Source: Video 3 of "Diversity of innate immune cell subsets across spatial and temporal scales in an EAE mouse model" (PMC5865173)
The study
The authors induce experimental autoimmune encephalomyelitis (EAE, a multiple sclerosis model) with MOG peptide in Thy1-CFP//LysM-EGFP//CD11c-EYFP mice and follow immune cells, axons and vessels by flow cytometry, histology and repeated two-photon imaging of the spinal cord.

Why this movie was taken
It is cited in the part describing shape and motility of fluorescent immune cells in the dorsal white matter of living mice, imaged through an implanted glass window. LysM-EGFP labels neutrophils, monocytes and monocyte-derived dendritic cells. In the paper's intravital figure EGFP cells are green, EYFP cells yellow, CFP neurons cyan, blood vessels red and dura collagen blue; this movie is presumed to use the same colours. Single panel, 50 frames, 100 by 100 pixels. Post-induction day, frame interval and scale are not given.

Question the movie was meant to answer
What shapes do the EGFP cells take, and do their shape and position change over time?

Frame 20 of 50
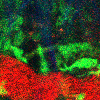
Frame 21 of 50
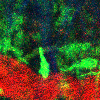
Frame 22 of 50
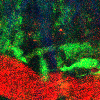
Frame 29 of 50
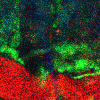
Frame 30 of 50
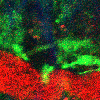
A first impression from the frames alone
A tissue myeloid cell approaches the vessel, probes over it, then withdraws and crawls along its outside. Seen: the front lies over the vessel outline from about 21-22 to 31, a side branch grows (27-31), the arm over the vessel is lost (32-38), and the cell settles along the outer margin to frame 50. In EAE, movement from blood to tissue is usually emphasised; travel toward a vessel with rejection of the vessel-side arm is less expected. Inference: abortive re-entry into blood, perivascular patrol, or sampling of the vessel wall.

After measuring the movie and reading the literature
Immune cell meets vessel, turns, stays beside it
In the spinal cord of a mouse with MS-like disease, one crawling immune cell reached a blood vessel, overlapped its edge for about two minutes, turned sideways and stopped beside it, probably without entering the blood.

What cannot be settled comes first: this is one cell in one optical plane, with no endothelial label, so its exact position relative to the vessel wall is unproven, and one track cannot show attraction to vessels.

The behaviour itself is real. In this day-16 EAE spinal cord an EGFP+ myeloid cell crosses tissue toward a large vessel, overlaps the red outline, branches, withdraws the overlapping part and stops beside the vessel. Drift is far smaller than its path. Its leading edge advances from y 47 to 86 by frame 27; overlap with the vessel rises from 0 pixels at frame 20 to 97 at 27, then falls. At about 12 s per frame overlap lasts about two minutes. Its shape is continuous through the turn. It settles rather than crawls on: the left edge hardly moves after 36, and the right edge merges with a neighbour.

Did it enter the blood? Probably not. Circulating green cells displace dye, with red below surroundings in 18 of 22 objects. Over full lumen, the arm does so in 1 of 9 frames (median 1.05 against 0.89), and dimness does not explain the difference. The arm also stands across the vessel while most blood-borne cells appear in one frame. The frames are not independent, and the cell's own red signal could hide some displacement. An argument in my first draft failed: the vessel edge is not unusually blurred here (6-7 pixels, against 5-14 along the margin), so I no longer infer a specially sloping wall. Ordinary amoeboid turning outside the vessel is the likeliest reading, about 70%; an arm within the wall, about 15%, would look the same.

No other movie repeats it: 0 of 4 show an EGFP+ cell approaching, overlapping and turning. Video 2 has a yellow cell whose process over a vessel disappears. Video 1 shows green cells moving along a vessel's outside.

The authors use this movie for shape change, and report migration along external vessel surfaces. Neither their text nor Figures 6-8 or Supplementary Figures 4-6 report this event. LysM-GFP neutrophils have been filmed approaching brain vessels, moving perivascularly and re-entering blood after LPS; abluminal crawling is known in muscle venules. What remains new is one unproven withdrawal event in EAE. Its cause and any patrol or sampling function are untested.

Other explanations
(a) Abortive re-entry into the lumen, ~7%. For: overlap then withdrawal. Against: no dye displacement over full lumen in 8 of 9 frames; not swept along. Own red signal keeps it open.
(b) Arm within the wall, beneath endothelium (probing or sub-endothelial crawling), ~15%. Would look the same; untestable here.
(c) Cell passes above or below without contact, ~5%. Single plane allows it; its stop at the margin speaks against it.
(d) Two cells before and after frame 31, or focus/registration artefact, ~3%. Against: continuous shape in the frames viewed, 28-38; the branch's red-positive spot moves from x51 (31-34) to x59 (36); residual shifts are small. Contact with a neighbour from 34 leaves the right edge in doubt.
'Rejection', attraction to vessels, patrol and wall sampling are untested: 1 cell, no track statistics.

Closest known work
Nearest opened: PMC7753044 (passages). Same: LysM-GFP cells in inflamed CNS approach a vessel, move perivascularly and, rarely, re-enter blood. Differs: LPS, brain, entry completed. Left as new: one approach-overlap-withdraw event in EAE spinal cord, with entry unproven.
PMC5865173 (source, opened): same movie; reports external perivascular migration, not this event.
PMC9672103 (opened passages): abluminal neutrophil crawling on pericytes after diapedesis; muscle venules, outward direction, wall labelled.
PMC10151683 (opened passages): T cells in EAE leptomeninges; no matching event in passages read.
PMC5332504, PMC8284598, PMC7190919: search listings only, not opened.

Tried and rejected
Sloping-wall argument from an unusually blurred edge: rejected by the margin-wide width measurement. Position-matched dye control in the low-red ramp: not possible, only 1 circulating object lay there (ratio 0.97); ramp pixels (median 1.16) are therefore not used. Whole-arm ratio (1.11 or 1.12) replaced by the full-lumen subset. Brightness-focus correlations as an accidental z-scan: n=10 with a time trend, hint only. Dye uptake at the vessel: the cell's red-positive content (peak ~200 at frames 1-9, lower at 10-29, over 200 at 36-49, low at 50) precedes contact; may be EYFP, debris or focus. Thresholded mask after 34 merges the neighbour, so only left and lower edges are used.

